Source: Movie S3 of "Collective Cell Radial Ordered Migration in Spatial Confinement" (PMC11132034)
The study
The authors culture NIH3T3 fibroblasts on micropatterned adhesive areas of defined size and shape, film them for about 60 h, and analyse how single cells and the whole group move, using tracking, velocity fields and a mechanical model.

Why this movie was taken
It is a comparison system for the single-cell motion analysis. It shows microglia, not fibroblasts, exposed to ADP; no micropattern is mentioned for it. It is a single greyscale transmitted-light panel with a relief-like look (the microscope used in the study is a differential interference contrast instrument). No fluorescent marker is described. Small coloured dots, later coloured lines, are drawn over the image; the text available does not explain them, but they appear to be tracks of individual cells, with colour probably only separating one track from another. A dark tapered object comes in from the right edge; the text does not name it or say how ADP is delivered. The printed clock runs from 00:00:00 to 00:20:00, read as h:min:s, so 20 min, about 20 s per distinct frame. Scale bar 100 µm.

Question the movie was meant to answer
How do individual microglia move in the presence of ADP, and how straight and how consistently oriented are their paths?

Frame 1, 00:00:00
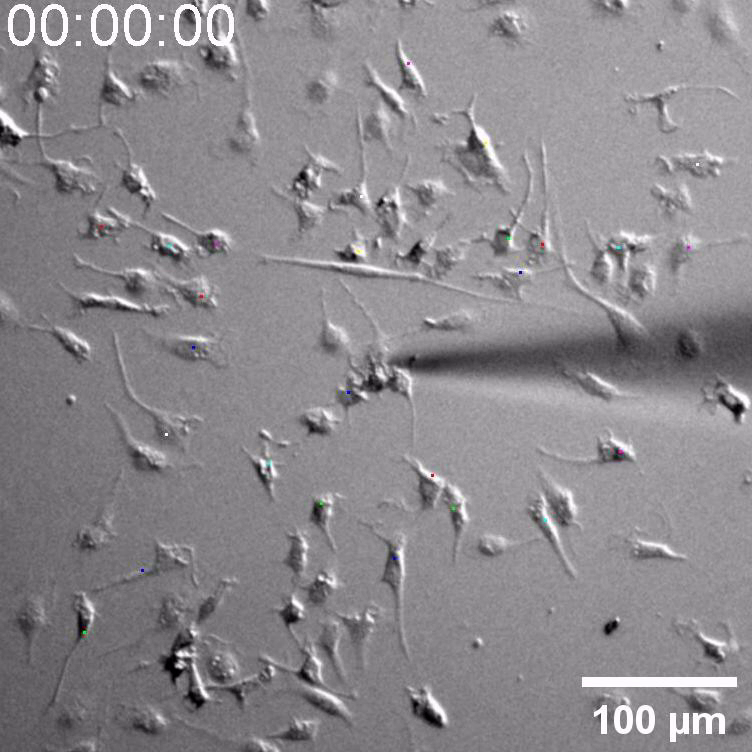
These are cultured microglia, the brain's resident immune cells, crawling on a flat substrate. In other work, microglia detect ADP leaking from damaged cells mainly through P2Y12, a Gi-coupled receptor, and directed motility toward ATP in brain tissue needs PI3K activity, though the PI3Kγ isoform matters little (PMC7769883). In crawling cells generally, such signalling drives Rac and actin protrusion on one side while myosin contraction pulls in the rear. A gradient can therefore give each cell a direction, whereas uniform ADP raised the speed of human iPSC-derived microglia without making their tracks straighter (PMC8906810). The tapered object is probably a micropipette releasing ADP at its tip, since the authors' legend calls this ADP-induced chemotactic migration, and the tracks will test how straight the paths are and whether they share a target.

The population already looks polarized. Many cells have a compact, ruffled body and one long, thin process, probably a trailing tail that is slow to detach. Above the tip these tails often point up and away, below it many point down, and several cells to the left trail theirs outward, so many bodies lie on the tip-facing side. A small clump of cells already sits at the tip. This suggests that the cells sensed ADP before the clock started, although one frame cannot show movement. The response is not uniform: some cells are multipolar or very elongated, and one below and to the right of the tip is arranged the other way round, with its long process on the tip-facing side.

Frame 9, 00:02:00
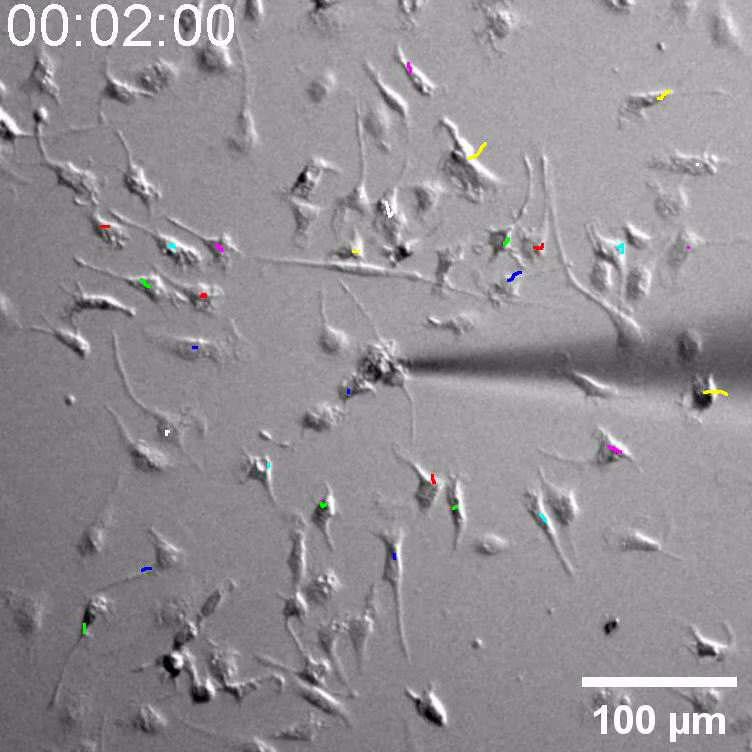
The microglia are now crawling, and the fastest ones head toward the pipette tip, which favours a graded ADP source over a general rise in motility. The cell beside the pipette shaft and the large cell above the tip each travel about 15 µm in two minutes, both tipward. The large cell also loses one of its upper branches, keeping a single thick rear process, as expected if Rac-driven actin assembly wins at the front while myosin contraction clears the back.

The cell below and right of the tip, whose long process already lies on the tip-facing side, creeps about 9 µm tipward and pushes a second protrusion toward the shaft, so it probably has two competing fronts rather than one settled polarity. The clump at the tip becomes more compact.

Most other bodies move only a few micrometres. Several long tails stay anchored, so probably adhesion still holds many cells. The response remains mixed: an elongated cell far to the left shortens its tip-facing end. Two minutes is too brief to judge straightness.

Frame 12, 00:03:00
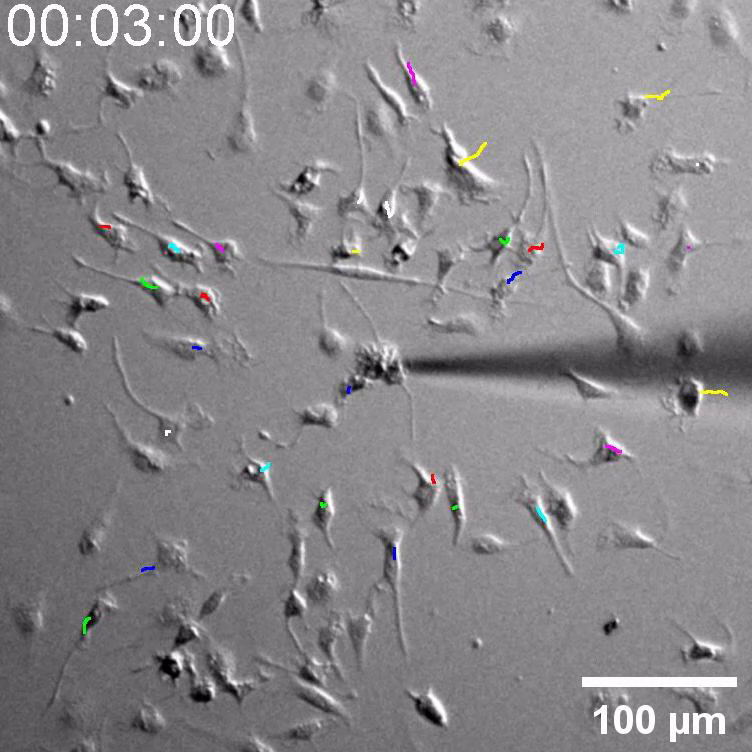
The microglia keep converging on the pipette tip, and now cells on opposite sides move in opposite directions, which argues against a shared drift and strengthens the case for a local ADP source. A spindle-shaped cell far above the tip crawls down about 6 µm, while below it one cell extends its front up and toward the tip and its neighbour with a broad front advances a few micrometres. The cell beside the shaft moves roughly 10 µm tipward behind a ruffled front.

Steering is less exact than the shared goal. The cell at the upper right gathers its elongated body and travels about 8 µm mainly sideways, yet its newest lobes point more toward the tip, so its front may be turning up the gradient.

The far-left elongated cell retracts its tip-facing end by more than 15 µm, probably by myosin contraction or loss of adhesion. So protrusion is not uniformly stabilized on the tip-facing side.

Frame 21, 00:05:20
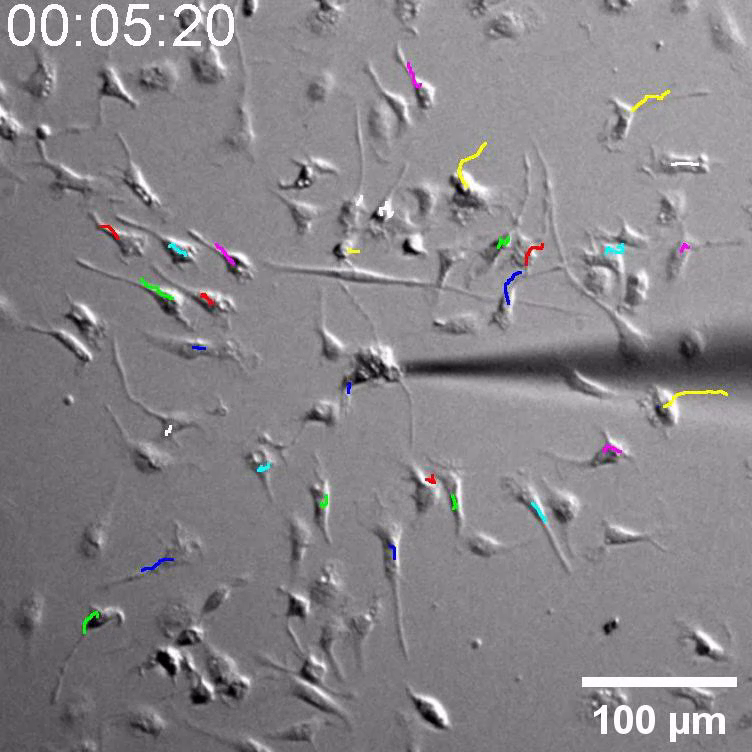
The microglia keep their heading toward the tip while individual paths begin to bend, so they share a target better than they share straight tracks. The cell at the upper right supports the earlier guess of steering: it builds a front pointing down toward the source, then its body follows by about 11 µm, leaving a thin rear process. The large cell above the tip pulls in its thick rear process over this interval and now descends behind a ruffled lamella, probably through myosin contraction and adhesion release.

On the left, several neighbours advance roughly 6–14 µm along near-parallel tipward paths, while the lower-left cells move up and inward. Their tails remain stretched behind, so bodies can advance before the rear lets go.

The cell beside the shaft is fastest, about 25 µm, but its latest step veers away from the shaft. Others mainly jitter or double back, and one cell up from the clump rounds up, perhaps by losing adhesion. Sensitivity, local ADP or adhesion may differ between cells.

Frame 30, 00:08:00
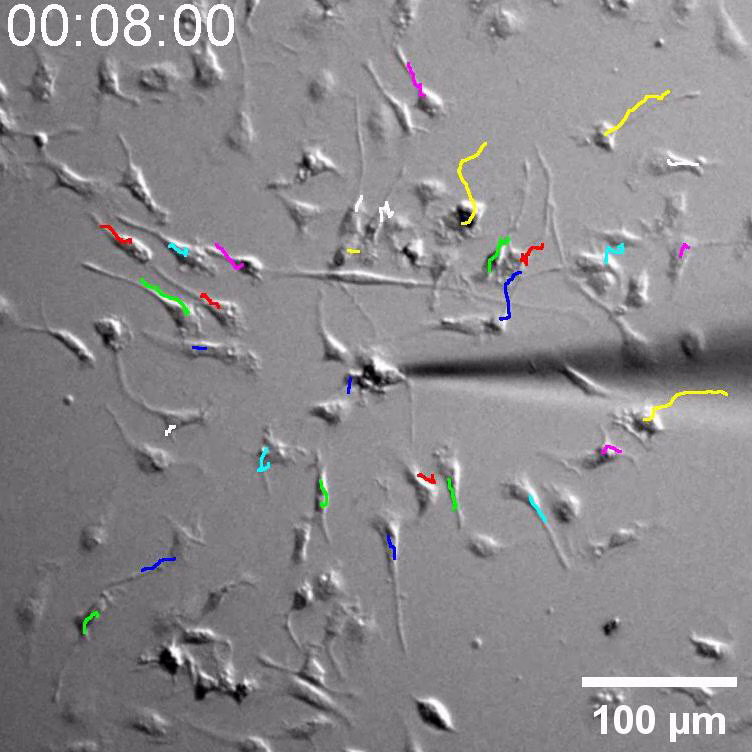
The microglia keep climbing toward the pipette tip, and the strongest responders persist for minutes while correcting course, as expected if the front is repeatedly rebuilt on the side sensing more ADP. The upper-right cell, now turned, travels about 23 µm almost straight at the source, and the large cell above the tip covers a similar distance along a curve, its body becoming compact. Below the tip, several cells advance roughly 7–12 µm upward, so the movement remains convergent.

Local obstacles and cell state shape the paths too. One cell descending toward the shaft moves about 10 µm, then stalls where it meets the end of an elongated neighbour; contact probably blocks or redirects its front. The cell beside the shaft slows, still veering off despite a broad lamella, and the lower-left pair has stalled.

The rounded cell near the clump puts out lobes again, so its rounding was reversible. The cell with the tip-facing process barely advances while that process thins and breaks up, so a process extended toward the source does not by itself pull the body there.

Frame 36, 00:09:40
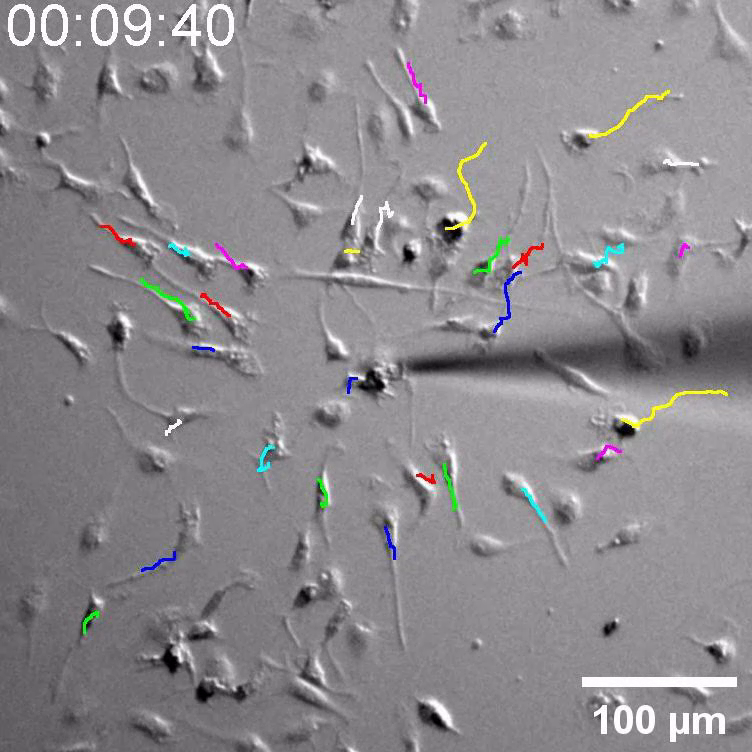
The microglia still converge on the pipette tip, but two of the strongest responders now zigzag, probably because competing protrusions steer them briefly off the ADP gradient before the next one corrects. The upper-right cell advances roughly 11–16 µm on a heading about 40° off the tip, and the large cell above the tip moves about 11 µm with a similar error, its body still compact; each still gains about 8 µm on the source. Left-hand cells continue the opposite way, so this is not bulk drift.

Contact delays rather than stops a cell: the one stalled against its elongated neighbour slips about 9 µm past it toward the shaft, about 5 µm of which brings it nearer the tip. The cell beside the shaft, earlier veering away, advances about 13 µm along it and then contracts its broad lamella into a compact body, possibly through myosin contraction.

Slower cells join in. A jittering cell above the tip now descends about 12 µm, and three cells below climb 6–10 µm behind stretched tails. The cell below and right of the tip, its long process now mostly withdrawn, slides about 5 µm with little gain on the source.

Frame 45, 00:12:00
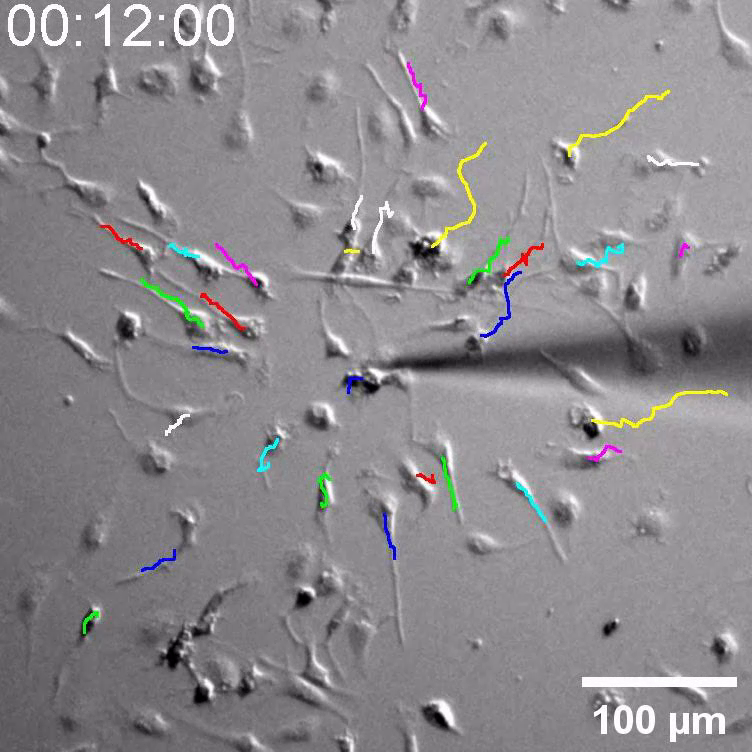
The microglia correct their zigzags: the strong responders turn back up the probable ADP gradient, which supports steering by repeated rebuilding of the front. The upper-right cell, after its sideways run, pushes lobes down toward the pipette tip and its body follows, about 18 µm in all. The large cell above the tip first stays compact, then spreads into a ruffled, multilobed body while advancing about 15 µm. The cell beside the shaft also re-extends lobes and gains about 20 µm, so its earlier contraction was temporary. Probably actin protrusion and myosin contraction alternate in these cells.

Left-hand cells advance roughly 8–12 µm on steadier paths. Farther out on that side, one cell withdraws its long outward process and shortens, as expected when rear adhesions finally release. Cells below mostly climb only 5–8 µm behind anchored tails.

The clump at the tip spreads sideways with a new lobe. The lower-left cluster rearranges without clearly heading tipward, so responsiveness or local ADP still differs.

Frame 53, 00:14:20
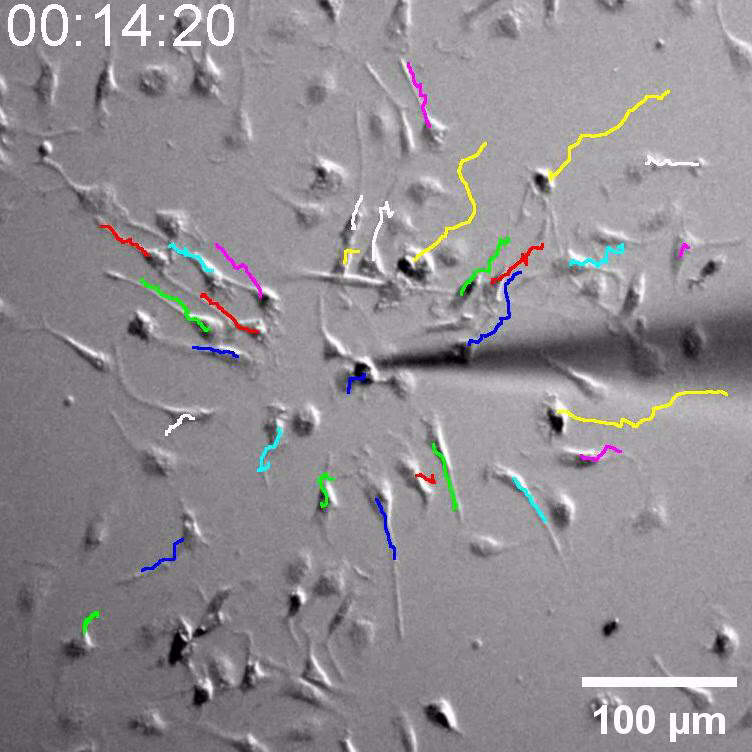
The strong responders hold the tipward headings they regained, so the course corrections last for minutes. The cell beside the shaft travels about 23 µm almost straight at the tip. The upper-right cell makes about 19 µm and the large cell above the tip about 15 µm, both tipward. The large cell draws its lobes back into a compact body yet keeps moving, so contraction here probably drives advance rather than a pause.

Ahead of it, a smaller cell crosses the thin process of the elongated cell that lies between them and the tip, gaining about 17 µm, so that process does not bar the way for every cell. Left-hand cells add roughly 5–13 µm, and two cells below climb 10–11 µm behind stretched tails. At the tip, the clump resolves into a dense cell pressed against the opening and a neighbour spreading beside it.

Directional control fails in one outlying cell: the outermost tracked lower-left cell retreats about 20 µm, then flattens. Its tail points that way, so an anchored rear may have pulled it back, perhaps helped by weak ADP there. One nearer lower-left cell, earlier stalled, moves about 9 µm tipward.

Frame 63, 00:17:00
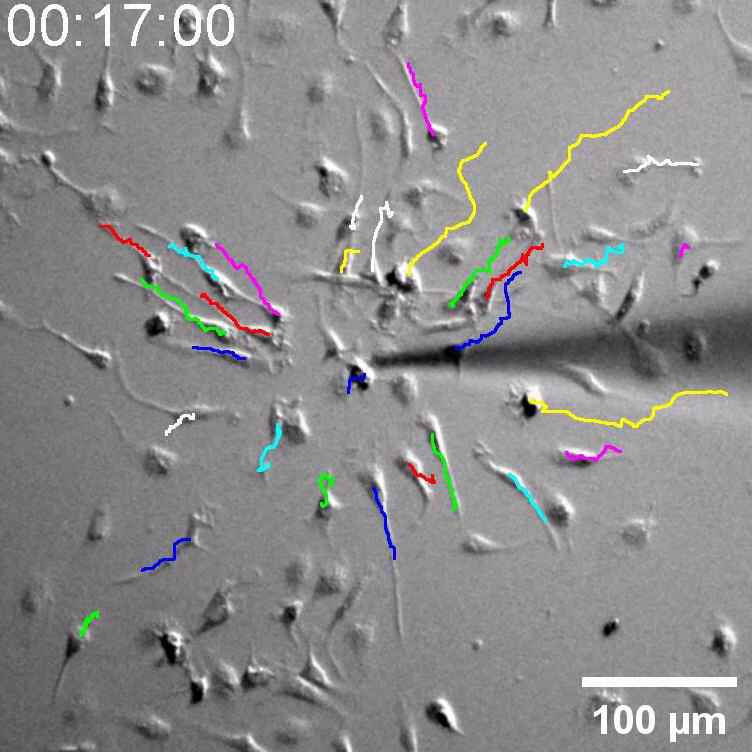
The microglia still converge on the pipette tip, but the large cell above it loses speed where other cells lie in its way. It covers only about 10 µm, slowing from about 6.5 to 4 µm/min, as it reaches the elongated cell's process, with the smaller cell already across and directly ahead; contact probably slows it, though a change in its own state could too. The upper-right cell makes its fastest straight run, about 26 µm directly tipward from much farther out, ending some 135 µm away, and the cell beside the shaft gains about 20 µm behind ruffling lobes. Speed therefore does not simply rise toward the source.

Left-hand cells advance roughly 5–16 µm, their ruffled fronts gathering side by side. Below and right of the tip, one cell extends its front about 15 µm tipward while its body barely follows, so protrusion leads traction. A far-right cell that has crept tipward for most of the movie, drawing out a thin strand behind it, moves about 15 µm more by its track, less by its body. The dense cell at the tip stays put, as expected at the source, while the outermost lower-left cell elongates away from it without advancing.

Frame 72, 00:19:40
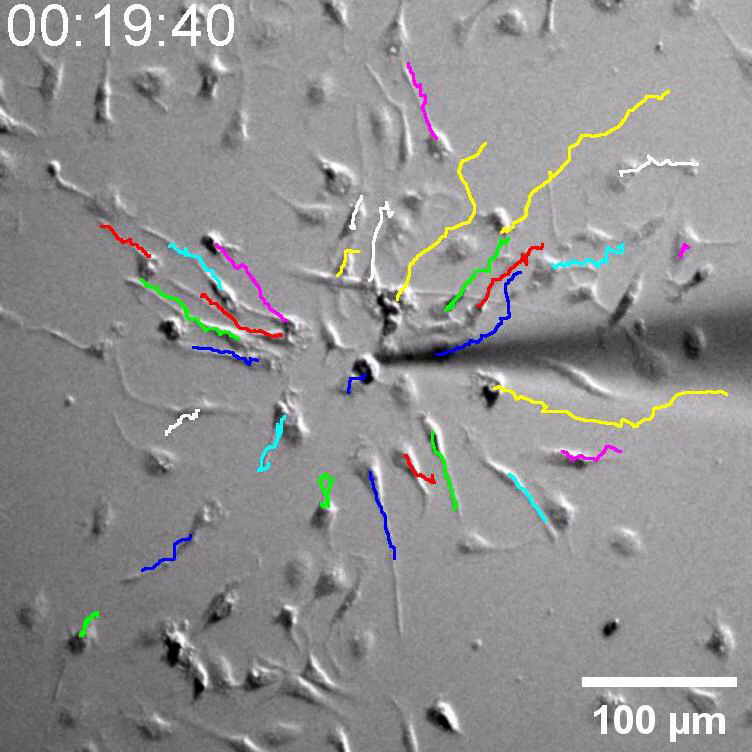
The microglia finish the movie still converging on the pipette tip, and the large cell above it gets across its elongated neighbour's process. It gains about 17 µm and closes on the smaller cell ahead, and the two line up as a narrow column pointing at the tip, whose foremost lobes almost reach the shaft. The border between them is no longer resolvable, so it is unclear whether the large cell squeezes its own front forward or simply presses against the cell in front. Contact delayed it rather than stopped it.

The cell beside the shaft advances about 25 µm and the upper-right cell about 21 µm; most left-hand cells add roughly 4–11 µm. Below and right of the tip, a front keeps lengthening without its body following. The outermost lower-left cell rounds up without joining in.

Over nearly 20 minutes, the fastest three cells achieved about 115–150 µm net displacement along fairly straight but corrected paths. Headings differ between sides yet share a centre, as chemotaxis to local ADP predicts, although the movie shows neither the gradient nor an ADP-free control.

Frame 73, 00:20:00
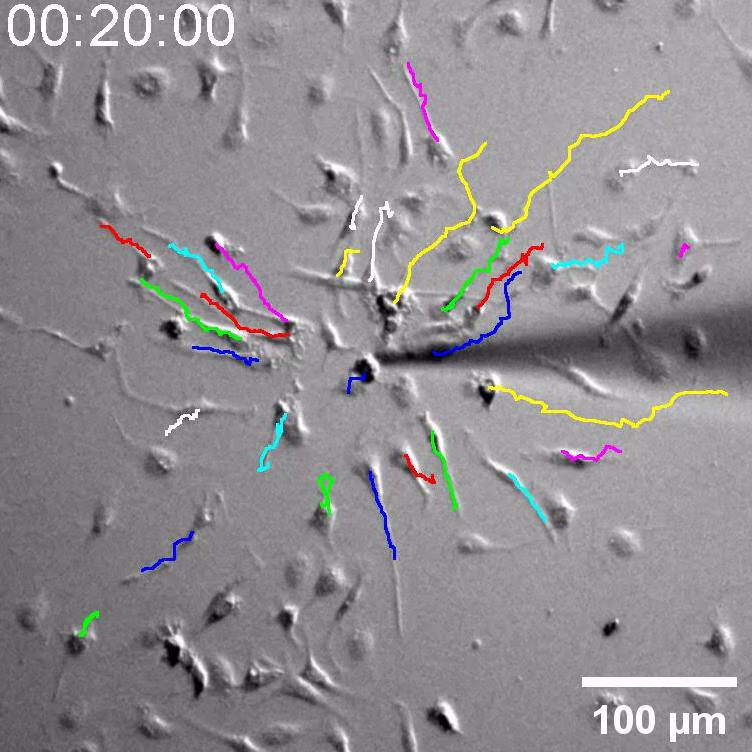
The microglia barely change in these last 20 seconds, so the convergence has neither finished nor reversed when filming stops. The cell beside the pipette shaft and the large cell above the tip each creep roughly 3 µm tipward, and one left-hand cell advances about 5 µm toward the tip. The upper-right cell's track steps about 7 µm, mostly sideways, but its body shifts less, so this may reflect a shape change or marker placement rather than a real turn. The dense cell at the tip stays put, while one cell below it moves about 5 µm away, continuing a looped path.

The finished tracks suggest that ADP sets a common goal while each cell's own protrusions add the wobble. The three longest paths are mostly direct despite their bends, whereas several short tracks double back, probably reflecting differences in sensitivity, adhesion or local ADP.

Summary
Microglia crawl by extending an actin-rich front, pulling the body forward by myosin contraction and releasing the tail. In other work, ADP acting on P2Y12 biases the front toward higher ADP; neither molecule nor gradient is visible here. At 00:00:00 many cells already trail tails away from the pipette tip, and a clump sits there, so they had probably sensed ADP before the clock started. By 00:03:00 cells on opposite sides move in opposite directions, toward the tip. From 00:05:20 the strongest responders bend and correct their paths, with the clearest detours by 00:09:40 (about 40° off) and recovery by 00:12:00, alternating ruffled, lobed shapes with compact ones, as if fronts are repeatedly rebuilt. Left-hand cells advance along near-parallel paths, while cells below climb slowly with tails still stretched. Above the tip, a small cell crosses an elongated neighbour's process by 00:14:20; a large cell slows there at 00:17:00, then crosses and lines up behind the small one by 00:19:40. Convergence continues at 00:20:00, but several cells double back, stay put or retreat.

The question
The movie answers this partly. Individual microglia move toward the pipette tip with frequent small corrections. Orientation is consistent relative to the tip rather than to one compass direction: 27 of 30 tracks have a start-to-end heading within about 30° of the tip direction, although they come from all sides. The three fastest cells gain about 120–155 µm in 20 min (6–8 µm/min), and net distance is roughly 0.88–0.93 of the drawn path; this is an upper limit, because backward steps overlie the line. Left-hand cells gain about 35–75 µm, on tracks at least as straight. One cell below the tip loops, one at the right barely moves and one at the lower left goes out and back. The tracked cells may be a selected subset, but untracked cell texture also shifts inward on average from all four sides, most weakly from below. Straightness alone would not prove a gradient; the shared centre is the stronger evidence. Without an ADP-free control or a measured gradient, ADP's role is inferred.

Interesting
Responsiveness does not simply follow distance. The upper-right cell starts about 240 µm from the tip yet is among the fastest, the outermost lower-left cell is about as far and makes no lasting progress, and some nearer cells barely move. Receptor level, activation state, adhesion or an uneven ADP field could differ. I am confident of the variation, not its cause; P2Y12 staining after tracking, with receptor blockade, would test it.

Rear release may limit speed. The large cell above the tip and the upper-right cell withdraw their long rear processes and run, whereas several cells below and to the left keep stretched tails and move at only about 2–4 µm/min. Confidence is moderate, since weak sensing could also slow them. Cutting tails by laser, or imaging adhesions and myosin, would separate these.

Left-hand cells gather side by side on near-parallel paths (00:17:00, 00:20:00), and two cells above the tip end in single file. This could be a shared gradient, or cells following neighbours' processes or secreted signals. Confidence in any interaction is low; isolated cells in the same gradient, or blocking ATP release and breakdown, would test it.

